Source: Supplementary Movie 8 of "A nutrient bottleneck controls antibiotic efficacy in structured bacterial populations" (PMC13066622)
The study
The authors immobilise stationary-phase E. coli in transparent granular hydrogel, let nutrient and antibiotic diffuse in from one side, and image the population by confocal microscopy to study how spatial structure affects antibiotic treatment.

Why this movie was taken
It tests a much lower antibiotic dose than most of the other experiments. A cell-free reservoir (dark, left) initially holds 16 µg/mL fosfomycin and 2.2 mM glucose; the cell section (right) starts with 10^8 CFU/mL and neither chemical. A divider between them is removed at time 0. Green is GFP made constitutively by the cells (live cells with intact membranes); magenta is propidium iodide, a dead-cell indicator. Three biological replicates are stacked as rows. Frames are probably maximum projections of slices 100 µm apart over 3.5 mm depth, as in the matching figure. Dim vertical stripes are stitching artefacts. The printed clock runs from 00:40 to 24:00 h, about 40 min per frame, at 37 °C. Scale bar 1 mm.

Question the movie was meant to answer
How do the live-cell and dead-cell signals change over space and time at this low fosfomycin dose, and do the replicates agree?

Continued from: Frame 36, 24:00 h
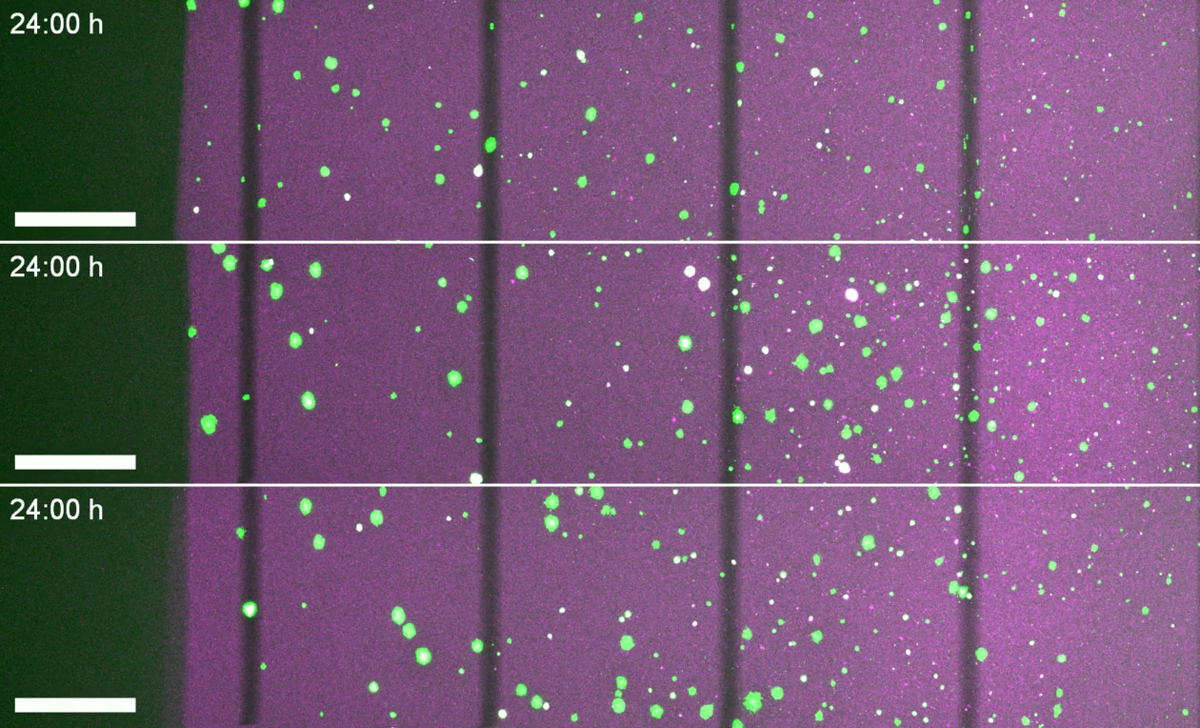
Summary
Starved E. coli are held in place while glucose and fosfomycin diffuse in from one side. Glucose probably wakes the cells, and wall synthesis blocked at MurA then makes growth lethal, so death follows nutrient supply. The population looks intact at 00:40 h. Weak propidium iodide signal rises near the reservoir from 02:00 h without GFP loss, and a stronger phase follows it inward. By 07:20 h the nearest 6.5–7.3 mm is stained. Cells within about 1 mm ahead of the edge brighten in GFP, by up to 25–40% as the edge moves deeper, before they die, the clearest sign that they grow first. The edge slows near 7 mm without stopping, probably because cells at the front consume the glucose, then advances to roughly 8 mm by 11:20 h and leaves view by about 12:40–14:40 h. GFP haze in the reservoir suggests release by lysis.

Rare GFP-bright spots, visible from about 09:00–10:00 h, grow in place into microcolonies: the largest are 70–80 µm wide at 18:00 h, exceed 100 µm by 21:20 h and reach 120–155 µm by 24:00 h. By then roughly 190 to 270 per replicate stud the dead population. Resistant or heteroresistant lineages are likely but unproven.

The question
The movie answers clearly for the signals and only partly for their causes. Propidium iodide rises from the reservoir inward (07:20 and 11:20 h), and new GFP then appears only as discrete colonies (18:00 and 24:00 h). Diffuse GFP is a poorer marker of death here: it falls by about a third near the boundary but settles near its starting level deeper than about 6 mm, probably because released or trapped GFP lingers. The replicates agree on this sequence, roughly on front depth (within about 0.6 mm) and on colony density being higher at depth than near the boundary. They differ in severity and timing: replicate 1 stains more weakly at 07:20 h and its colonies start later, replicate 2 clears first and has most colonies. In the study's glucose-free movie, 128 times more fosfomycin kills almost nothing, which supports glucose-dependent killing. A drug-free control was not among the movies compared, and intact, non-growing cells among the corpses cannot be excluded.

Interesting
1. The killing edge slows near 7 mm, then gently speeds up. Glucose consumption may shield deeper dormant cells until the consumers die. I am fairly confident that consumption sets the depth: with ten times more cells at 64 µg/mL, the edge lies only about 0.4–0.8 mm deep at 07:20 h, against 7–8 mm or more at the lower density and that dose. The later speeding up is less certain; a glucose-uptake mutant or a glucose sensor would test it.

2. Colonies are several times denser beyond about 5 mm than in the nearest 2 mm in replicates 2 and 3, and less steeply so in replicate 1. The study's 64 µg/mL movie has only about 40 per replicate. Uniformly scattered, fully resistant mutants would predict neither; lower drug exposure, low-level resistance, heteroresistance, or mutants arising in the brief growth before death could. Heteroresistant subpopulations near 10⁻⁵ are known in E. coli metabolic knockdowns (PMC12993851). Confidence in the cause is low. Recovering colonies by depth, measuring MICs before and after drug-free passage, and sequencing glpT, uhpT and their regulators would separate these.

3. Some colonies become bright in both signals and tend to widen more slowly, and a few large ones gain a propidium iodide-bright core within a GFP-bright rim (24:00 h). Crowded inner cells may be starving, resistance may be partial, or released DNA may bind the dye around living cells (PMC6482146). I am fairly sure of the pattern and unsure of its cause. High-resolution stacks, DNase treatment, oxygen sensors, and adding nutrient or removing drug late would distinguish these.

